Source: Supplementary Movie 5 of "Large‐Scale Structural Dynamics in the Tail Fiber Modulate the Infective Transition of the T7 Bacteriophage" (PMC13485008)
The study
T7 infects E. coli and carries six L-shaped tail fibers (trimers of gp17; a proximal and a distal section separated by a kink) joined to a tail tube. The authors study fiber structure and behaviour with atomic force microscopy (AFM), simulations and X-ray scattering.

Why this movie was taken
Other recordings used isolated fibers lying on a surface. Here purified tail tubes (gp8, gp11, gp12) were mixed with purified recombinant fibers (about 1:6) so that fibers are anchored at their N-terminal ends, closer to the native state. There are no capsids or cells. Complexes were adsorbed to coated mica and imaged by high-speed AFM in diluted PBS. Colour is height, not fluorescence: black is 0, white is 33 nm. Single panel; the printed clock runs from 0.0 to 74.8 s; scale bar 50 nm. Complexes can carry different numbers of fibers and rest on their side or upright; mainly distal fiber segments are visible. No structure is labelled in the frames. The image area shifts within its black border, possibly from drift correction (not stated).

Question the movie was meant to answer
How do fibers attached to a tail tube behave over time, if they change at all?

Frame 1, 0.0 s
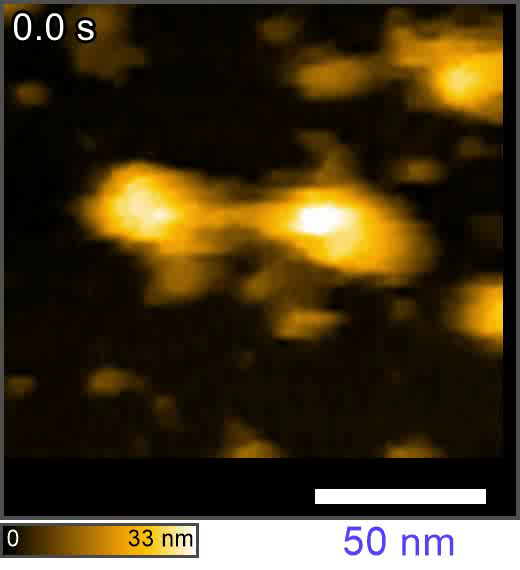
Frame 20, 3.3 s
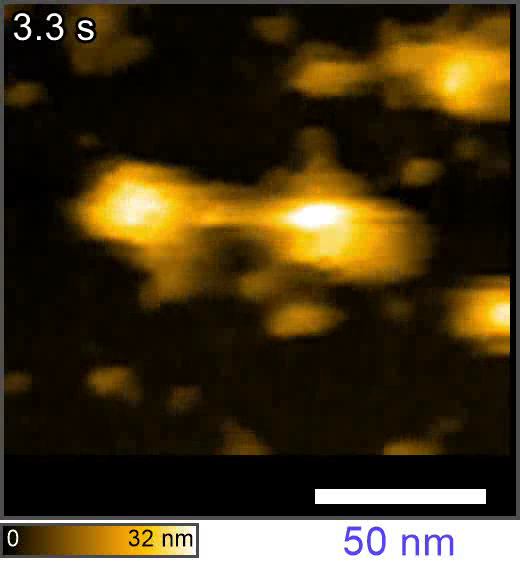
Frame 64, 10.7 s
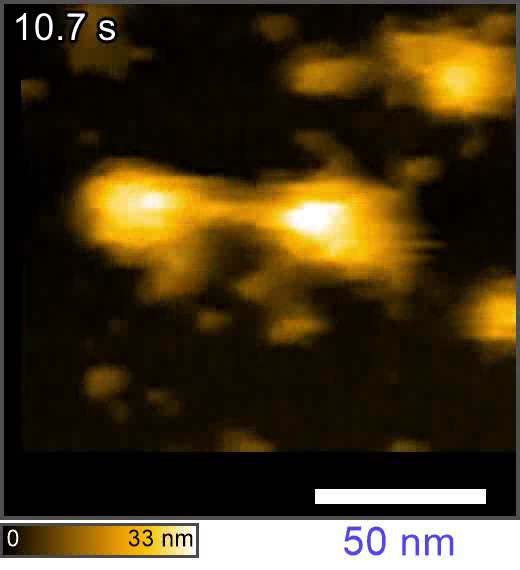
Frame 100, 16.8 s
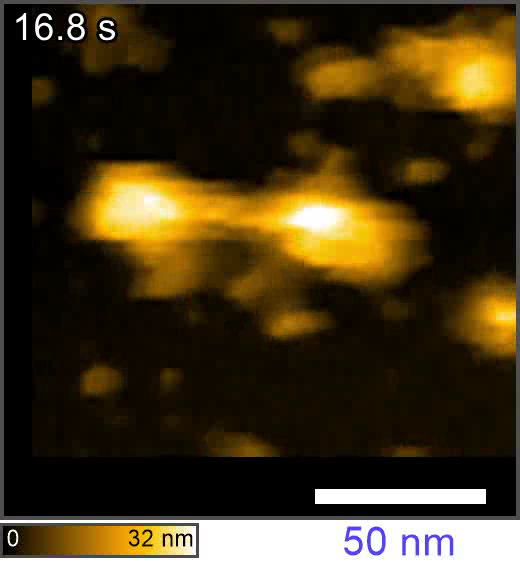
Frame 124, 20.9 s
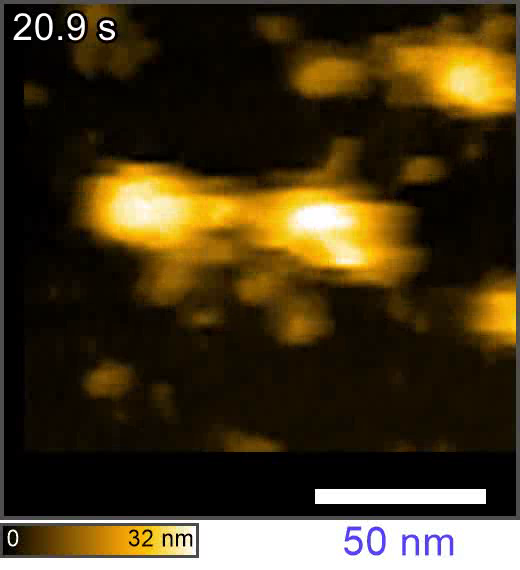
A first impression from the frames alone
A tethered fiber candidate alternates seconds-long dwells with flips completed within one scan, over a nearly fixed base. In the frames, the lobe is hooked toward the bridge or straight until about 11.2 s, leans the opposite way by the next scan (end displaced roughly 15 nm), and crosses back repeatedly up to 23 s while the tall core stays put. Repeated returns to similar postures argue against progressive sticking, detachment or one-way tip damage. Inference: an N-terminally anchored gp17 fiber has a few preferred postures separated by small barriers, with thermal swings interrupted by weak mica contacts. On a phage, similar flexibility could let distal tips sample host lipopolysaccharide, but no host surface is present here. Tip pushing is not excluded.

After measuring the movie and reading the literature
Tethered phage fiber tip flips back and forth
In one movie, one small arm on an isolated T7 tail complex often keeps roughly one direction for seconds and then swings sideways between two successive quarter-second scans; the motion is real, but it is the same fiber and movement that the source paper already shows.

T7 carries L-shaped fibers that must swing away from the capsid to find the host. This movie asks whether fibers held at one end by a tail tube still move. The reader chose one low lobe on the taller body; everything below is about that one lobe.

The decisive tests for cause cannot be run: force, scan direction and salt were not varied, and there is no fiber-free control or second tube-fiber movie. The test for discrete postures came out against the reader.

The motion itself is real. The file holds 294 unique scans, 0.255 s apart. The lobe is hooked left or straight until 11.2 s, leans right for eight scans from 11.5 s, returns at 13.5 s, and crosses again at 19.1, 21.2 and 22.2 s. Its outer part makes 8 of 92 steps above 6 nm, while static neighbours and its own mid-stem move about 0.4-0.5 nm at those moments. One poorly segmented blob is noisier. One step sequence includes a scan where the outer piece is missing. The end shifts about 13-19 nm at the clearest flips. Direction persists: 16 switches in 93 scans against 28 when shuffled, and 26 against 61 in the next 132 scans; the first 45 are almost all left, so they add little.

'A few preferred postures' fails. Removing the one 2 s right-leaning visit leaves a single broad distribution, and scans 94-225 give the same answer. After 57 s the lobe moves far left with only partial return, so sticking is not excluded there.

Thermal bending or twisting of an anchored fiber slowed by surface contact is the likeliest cause, but it is inferred. The paper reports a soft hinge and shoulder, and an isolated fiber straightens and recovers in 1 of 51 scans; the isolated fibers opened do not show two-sided dwells. Tip pushing remains open: flips lie along the streak axis and the oscillation was 6-7 nm, though steps go both ways and do not follow edge streaking.

The finding is largely printed already. Figure 7d marks this lobe, and its last two panels are one of the eight steps. The authors call it twisting and state that tube-bound fibers move like isolated ones; Figure 8 carries the searching idea. What remains is a small trace: persistence without stable clusters in one fiber, and a caution that this height image cannot separate twisting from bending or swivelling.

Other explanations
Tip pushing or dragging as main driver (about 20%; larger as a contributor). For: flips lie along the horizontal streak axis, inferred to be the fast-scan axis; tall streaked neighbour; 6-7 nm oscillation, against 1-2 nm for gentle imaging in a review. Methods give 80 nm fields at about 10 frames/s, while this movie runs at 3.9, so its exact settings are unknown. Against: steps over 5 nm go both ways (5 right, 4 left) and flip size does not follow edge streaking (rho -0.15, p 0.15). That covariate is weak. Not excluded.
Loose debris, or two overlapping pieces taking turns (about 7%). For: the outer piece vanishes or looks detached in some scans (14.6, 25.0 s). Against: mostly continuous with the stem. Not excluded.
Drift, bad registration or tip change (under 3% together). For: small shared jitter (rho -0.31 to +0.33 with neighbours; core jump vs flip size rho 0.26, p 0.01). Against: neighbours and mid-stem move about 0.4-0.5 nm at the eight flips.

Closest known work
Nearest: PMC13485008 (opened, the source): same movie, same lobe, one of the same flips printed. What is left: a scan-by-scan trace showing persistence for seconds, a fairly steady stem, and no stable clusters, for one lobe. PMC9569847 (opened in passages): T7 search on cells, favours rolling over walking; no single tethered-fiber motion in the passages read. PMC6702177 (opened in passages): fiberless tail tube and fiber dock. PMC9776203 (opened in passages): high-speed AFM of disordered tails moving on mica, with discussion of tip disturbance; different protein. PMC6957217 (title and opening only): T4 long tail fiber.

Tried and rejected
First tracer used a colour-bar row crossed by printed text, discarded and recalibrated. Farthest-tip tracer sometimes caught the body edge; replaced by an upper-band centroid. Core-height covariate was constant from saturation, no result. Dwell fitting not attempted: one lobe, few events. S2 angle measure (median 86 degrees, SD 7.6, 288 of 307 scans) is crude; its step near 3 s falls beside missing scans and may be segmentation, and it does not match the paper's trace. My first S3 sampling missed the jump; all 51 scans show it once.

